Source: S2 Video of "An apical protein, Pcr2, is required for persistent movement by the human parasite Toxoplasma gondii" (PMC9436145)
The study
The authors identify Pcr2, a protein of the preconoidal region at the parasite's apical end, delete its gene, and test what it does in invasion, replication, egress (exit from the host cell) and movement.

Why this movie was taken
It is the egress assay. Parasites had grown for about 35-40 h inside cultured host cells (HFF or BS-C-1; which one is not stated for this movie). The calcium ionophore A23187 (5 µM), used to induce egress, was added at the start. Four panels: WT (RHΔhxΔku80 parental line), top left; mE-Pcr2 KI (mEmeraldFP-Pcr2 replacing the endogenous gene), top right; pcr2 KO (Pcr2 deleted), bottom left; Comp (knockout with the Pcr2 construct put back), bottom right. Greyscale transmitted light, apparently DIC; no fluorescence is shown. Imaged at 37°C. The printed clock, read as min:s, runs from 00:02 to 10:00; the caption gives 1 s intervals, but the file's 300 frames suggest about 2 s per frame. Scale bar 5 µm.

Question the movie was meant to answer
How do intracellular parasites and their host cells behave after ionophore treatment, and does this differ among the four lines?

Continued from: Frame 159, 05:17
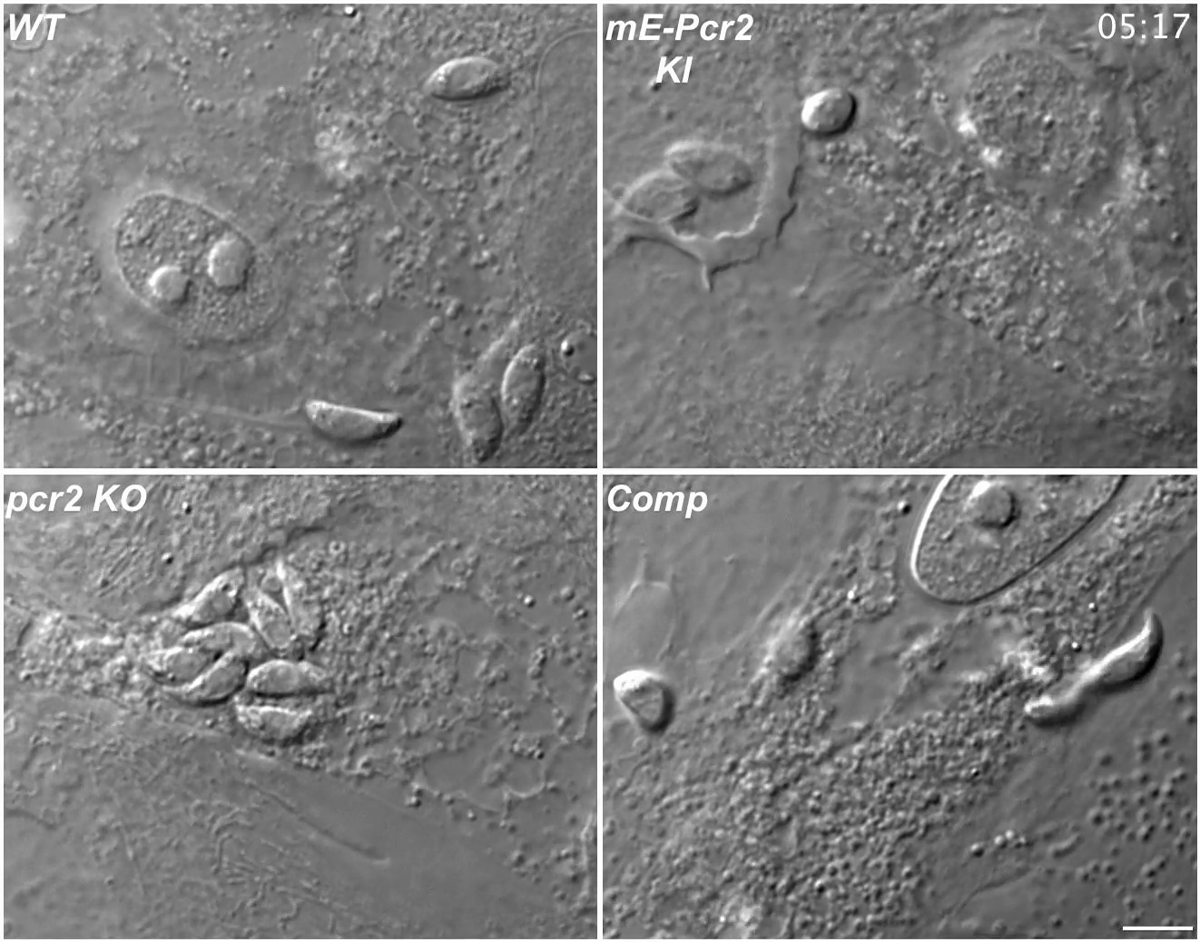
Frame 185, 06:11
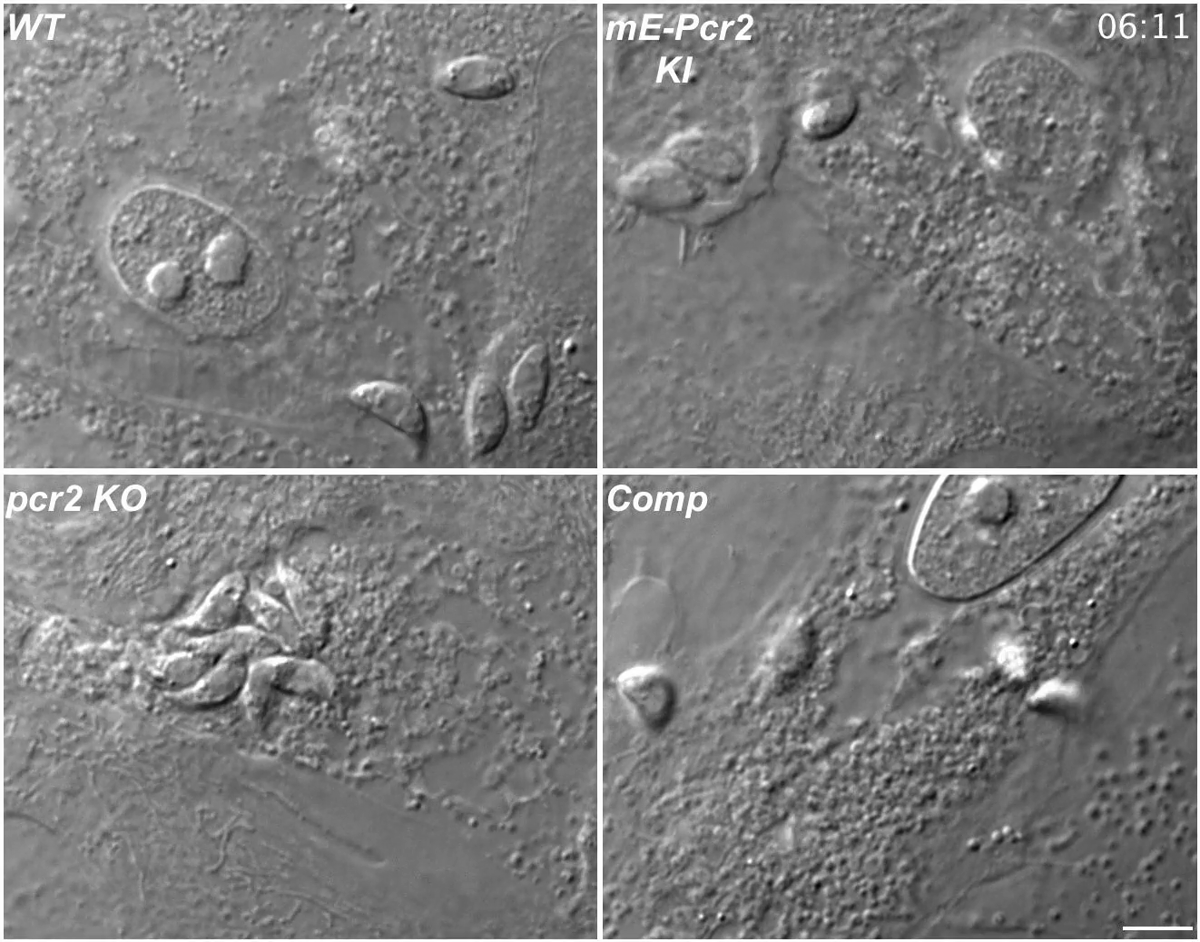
The Comp parasites now separate: one sister glides off while the other stays anchored. By 05:26 the long joined profile has split, confirming it was two cells. The outer one runs along the host margin, about 7 µm in 10 s, and leaves view past the nucleus by 05:43. The remaining one keeps its inner end at the edge of the granules while its body swings from oblique to crosswise, then tips to a short, blurred profile, so its motor probably works against a held end.

In the knockout, the lowest parasite swings from crosswise to steep by 05:26 and stays put, its inner end near its sister's. Swinging back and forth like this looks much like the anchored Comp cell, but no release follows, so sustaining travel seems to be what fails.

The WT crescent creeps 2-3 µm toward the pair, mostly after 05:52, while turning oblique. The knock-in loop draws in around its ovals, leaving a thin spike like a retraction fibre, which strengthens the retracting host membrane reading.

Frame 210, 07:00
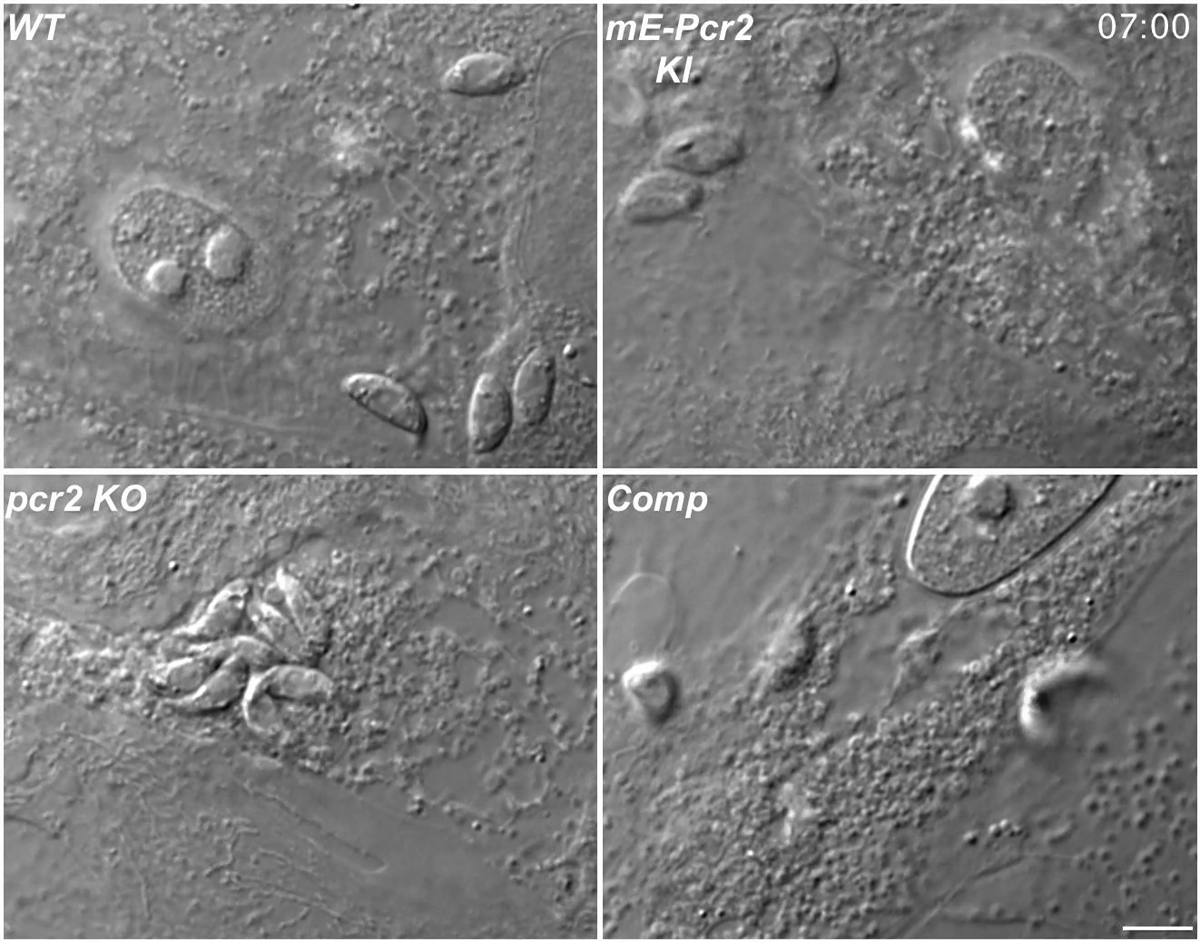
Another Comp parasite probably escapes from the granules through the place its sisters used, so egress from one vacuole continues seven minutes after ionophore. The anchored cell first swings outward and lengthens by 06:34-06:44 with its inner end nearly fixed. The disturbed granules behind it shift toward it, shrink from 06:26 and are gone by 07:00, when a curved, blurred profile about 10 µm long stands at the margin. That is long for one tachyzoite, suggesting a hidden sister has joined it, although a single cell freeing its trapped rear and smeared by defocus is possible. A gap already opened would explain the shared exit.

In the knock-in, the rounded parasite, standing on end until now, becomes two-lobed and then an oval centred about 3 µm away by 06:29, so it either tips down or squeezes under an edge. The membrane-like loop vanishes around its nearly stationary sisters, through retraction, refocusing or both.

The lowest knockout parasite stays steep, with its inner end against its crosswise neighbour so that the two outline an arch, and partly leaves focus: another posture change without departure. WT parasites hardly move.

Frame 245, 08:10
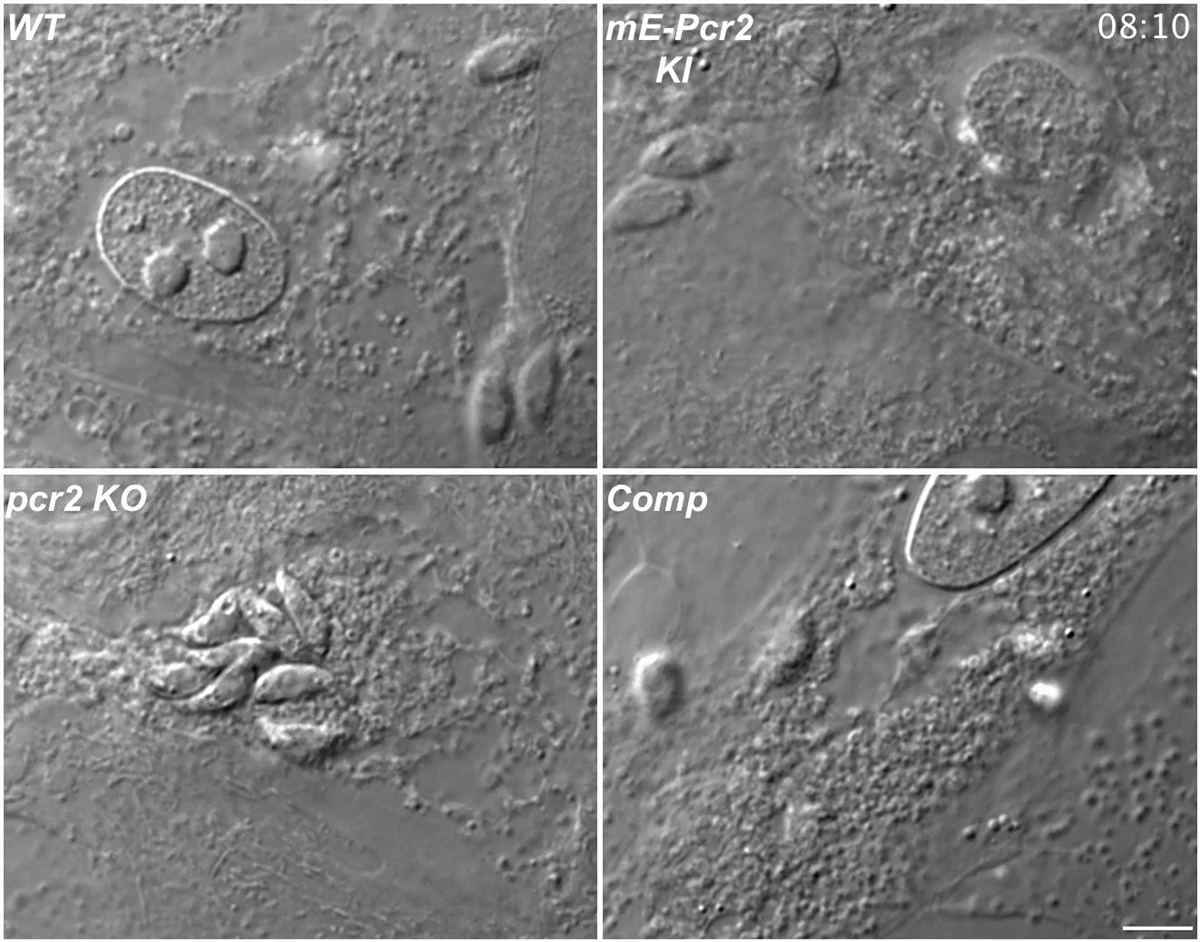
The knockout parasites show that they can glide, but in a circle: the lowest one leaves the cluster and curves back beside it, more than seven minutes after ionophore. From about 07:35 the cell slips beneath its crosswise neighbour, comes out at the far edge by 07:51, ploughs about 5 µm through the host granules by 07:57, close to normal gliding speed, then turns and by 08:10 lies parallel to that neighbour. It has covered roughly 15 µm, if one cell made the whole loop, yet ends only 3-4 µm from its start. The motor can therefore push a body through host cytoplasm without Pcr2; what is missing is a run that carries the cell away. The remaining sisters stay packed.

In Comp, the long profile resolves into two bodies at 07:11, confirming the hidden sister. The sister tips out of view by about 07:20 but is back as a crescent at 07:31, then sinks beneath the granules, so both remain. The other alternates between a compact spot and a sideways crescent with its inner end near the granules, as expected for an anchored cell with a working motor.

The stalled WT crescent pivots until 07:35, then leaves the field by 07:45, before the refocus, so probably by gliding. The knock-in ovals barely shift.

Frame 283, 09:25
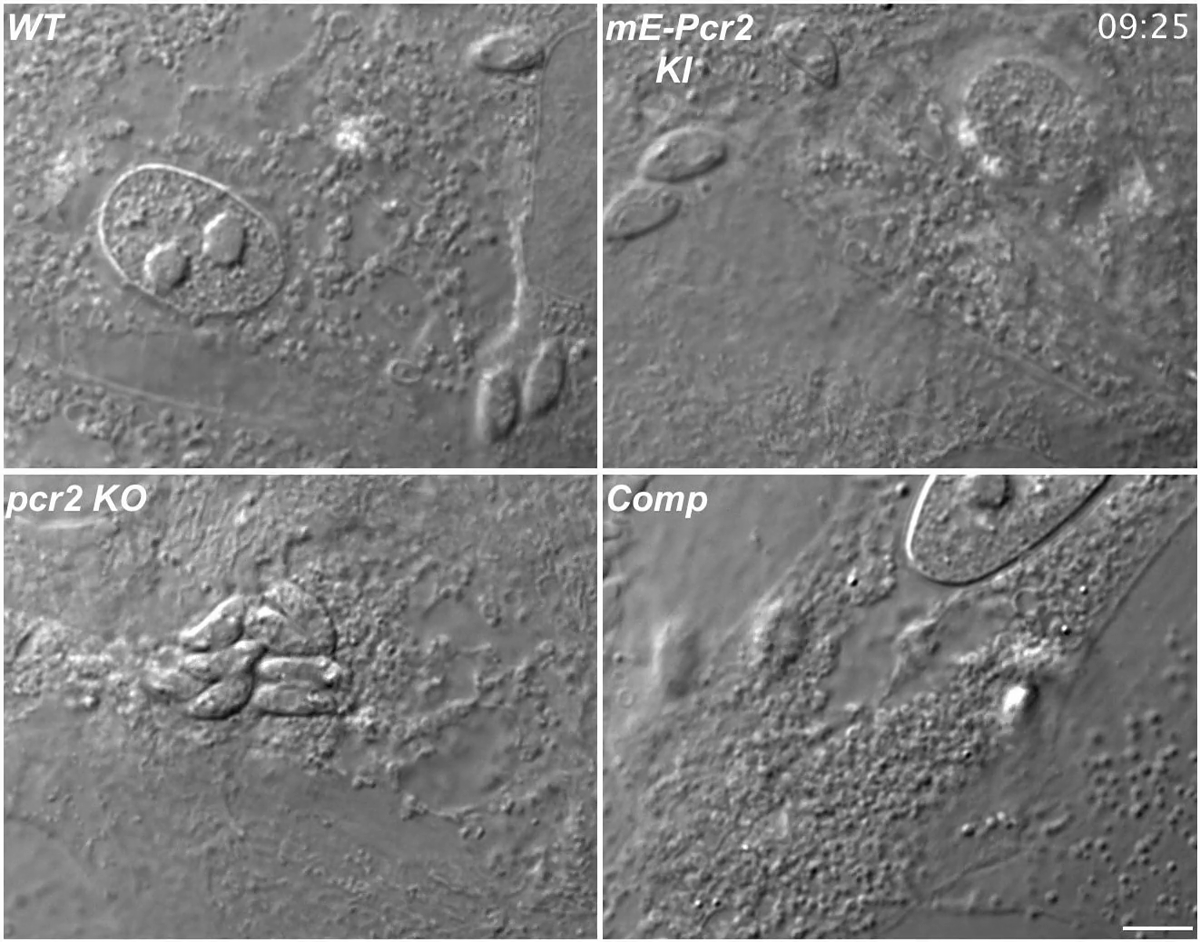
The knockout parasite that circled out is drawn or swings back among its sisters, so even its longest excursion does not become departure. Between 08:10 and 08:21 its body closes the gap and turns under its neighbour; it points outward at 08:48-09:00, then by 09:25 lies snugly parallel to that neighbour. A return within seconds suggests active turning while one end stays held, perhaps by the residual body, or confinement by vacuole or host material. One upper sister also comes to lie as a broad arc along the cluster's edge. After more than nine minutes the group remains together: movement persists, but escape does not.

Two Comp cells still share the exit beside the granules. One lengthens at 08:35 and 09:09-09:13 and shortens after each, with its inner end nearly fixed; at 09:09 the other also shows, as a crescent reaching out of the displaced granules above it. Their motors work without much travel. The membrane-like loop beside the outlying Comp parasite is reduced to a thin spike by 08:21, resembling the knock-in's probable membrane retraction. WT and knock-in parasites barely move, so late stillness does not distinguish the mutant; failure to disperse does.

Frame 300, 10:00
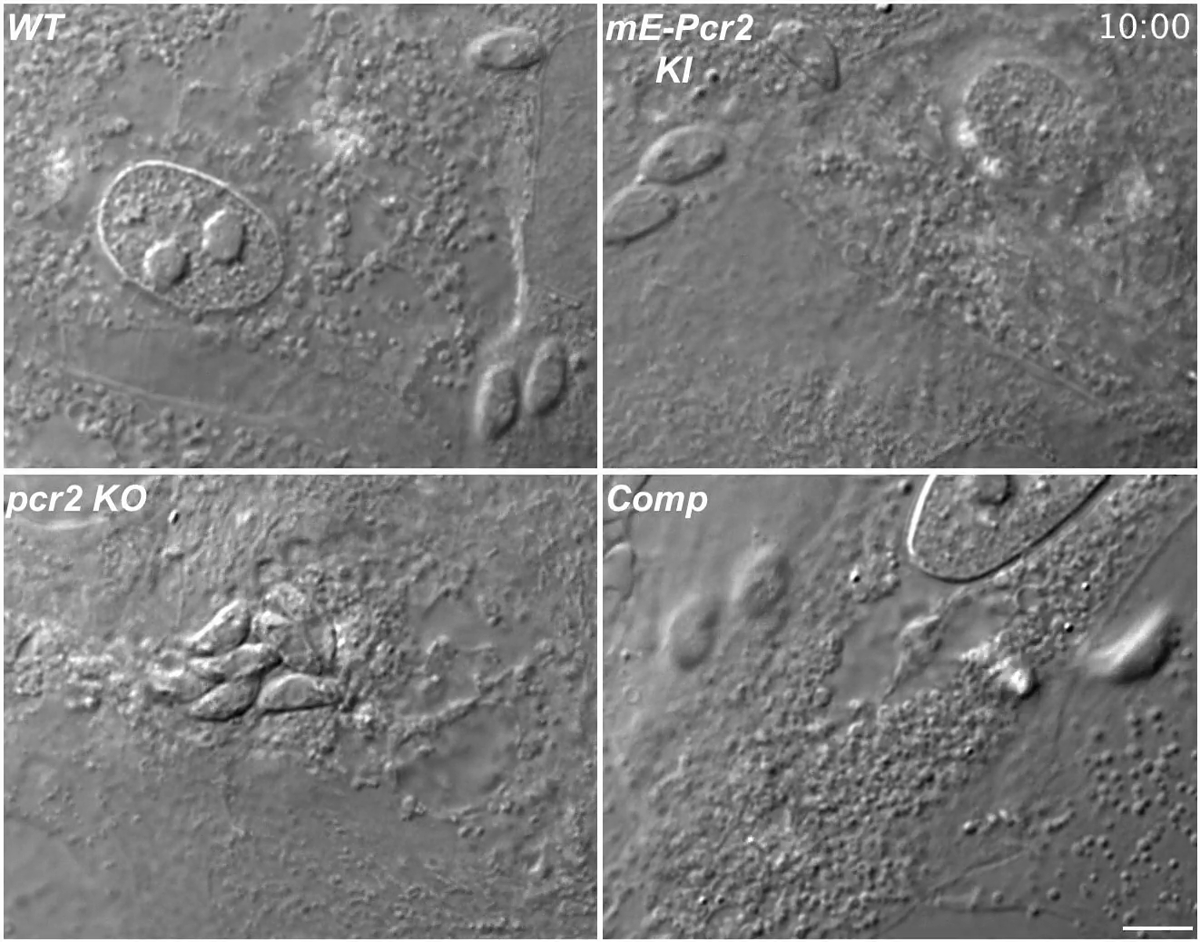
Comp parasites are still gliding ten minutes after ionophore. By 09:31 one enters from beyond the field, covers at least 5 µm by 09:38, near the earlier gliding speed, then stops beside the host margin as a thick crescent and only tilts. It may be a released sister turning back, though a parasite from a neighbouring vacuole is possible. The anchored cell lengthens at 09:31, shortens by 09:38, swings out again just before the end and at 10:00 points toward the old vacuole. On the opposite side, a blurred parasite clears the granules as an oval and shifts about 3 µm outward.

In the knockout, the upper of the two lower parallel cells slips out of view by 09:29, and the granules at the cluster's edge stay disturbed afterwards, so it has probably pushed beneath or above them; it is not seen to get away, and its sisters stay together. WT and knock-in parasites stay put, already dispersed.

In these single vacuoles, then, Pcr2 seems needed less for responding to calcium than for turning motor activity into sustained travel, although tethering, confinement or a secretion defect remains possible.

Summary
Raised calcium makes *Toxoplasma* tachyzoites secrete micronemes and activate actin-myosin motility, from other work; here ionophore forces that rise. At 00:02 all four lines sit as rosettes. Comp breaks apart by 00:32, WT by 00:44 and the knock-in by 00:51. Near-simultaneous dispersal of sisters suggests a shared threshold. Released parasites glide at about 1 µm/s, dent the host nucleus (Comp, before 01:02) and push through granular cytoplasm. Between about 01:02 and 02:05 several WT, knock-in and Comp parasites squeeze through narrow waists, probably while crossing the host surface. Their movement is episodic: some Comp parasites pivot about one held end for minutes, and others break out as late as 04:09-07:00. By 10:00 most WT and knock-in parasites in view are quiet.

The knockout sisters shift by 00:37 and swing repeatedly from 03:05, but stay clustered. One loops out through the granules at close to gliding speed and is back beside its neighbour by 08:10. Meanwhile the infected hosts deteriorate, with threadlike organelles becoming granules, including in the knockout. Thus the knockout parasites respond and move, but rarely convert movement into travel.

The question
The movie answers this partly. After ionophore, parasites carrying Pcr2 leave their rosettes within a minute, while the knockout remains clustered for nearly ten; at the end one member slips out of view at the cluster's edge. The 00:02, 01:24 and 10:00 frames show this most directly; 03:05-03:42 and 07:35-08:21 show the knockout moving without escaping. Knock-in and Comp resemble WT in dispersing, so the defect follows loss of Pcr2. Host cytoplasm deteriorates around all four vacuoles. With one vacuole per line, neither frequency nor timing differences can be measured. Nor can DIC show whether the knockout's vacuole membrane ruptured, whether secretion was normal, or exactly when parasites crossed the host membrane.

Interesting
1. The knockout's host becomes granular within the first minute, while a neighbouring cell still has threadlike organelles at 06:11. Damage may therefore need parasites as well as ionophore, perhaps secreted PLP1, which permeabilises the vacuole membrane (PMC9113570); secretion would then survive without Pcr2. In the study's companion movie with cell-impermeant DAPI, dye also enters the nucleus of a knockout-infected host, which fits. Moderate confidence: single vacuoles. Test with microneme secretion assays and a PLP1 knockout.

2. Host nuclei turn from smooth to grainy in the same order as the rosettes open, Comp, then WT, then knock-in, each within seconds of breakout. The WT nucleus is then about a quarter narrower by 02:33, in sharp focus. This suggests condensation on permeabilisation rather than a direct ionophore effect. Moderate confidence. Test with live DNA staining, volume imaging and ionophore-treated uninfected cells.

3. A knockout parasite covers about 5 µm in 6 s near 07:51-07:57, yet curves back; Comp parasites likewise swing about one nearly fixed end before release. Speed may be intact without Pcr2 while persistence fails, or a tether may hold the cell. The burst is fairly certain, the cause a guess. Test with labelled apical ends, host membrane and vacuole membrane in fast 3D imaging, and under actin inhibition.

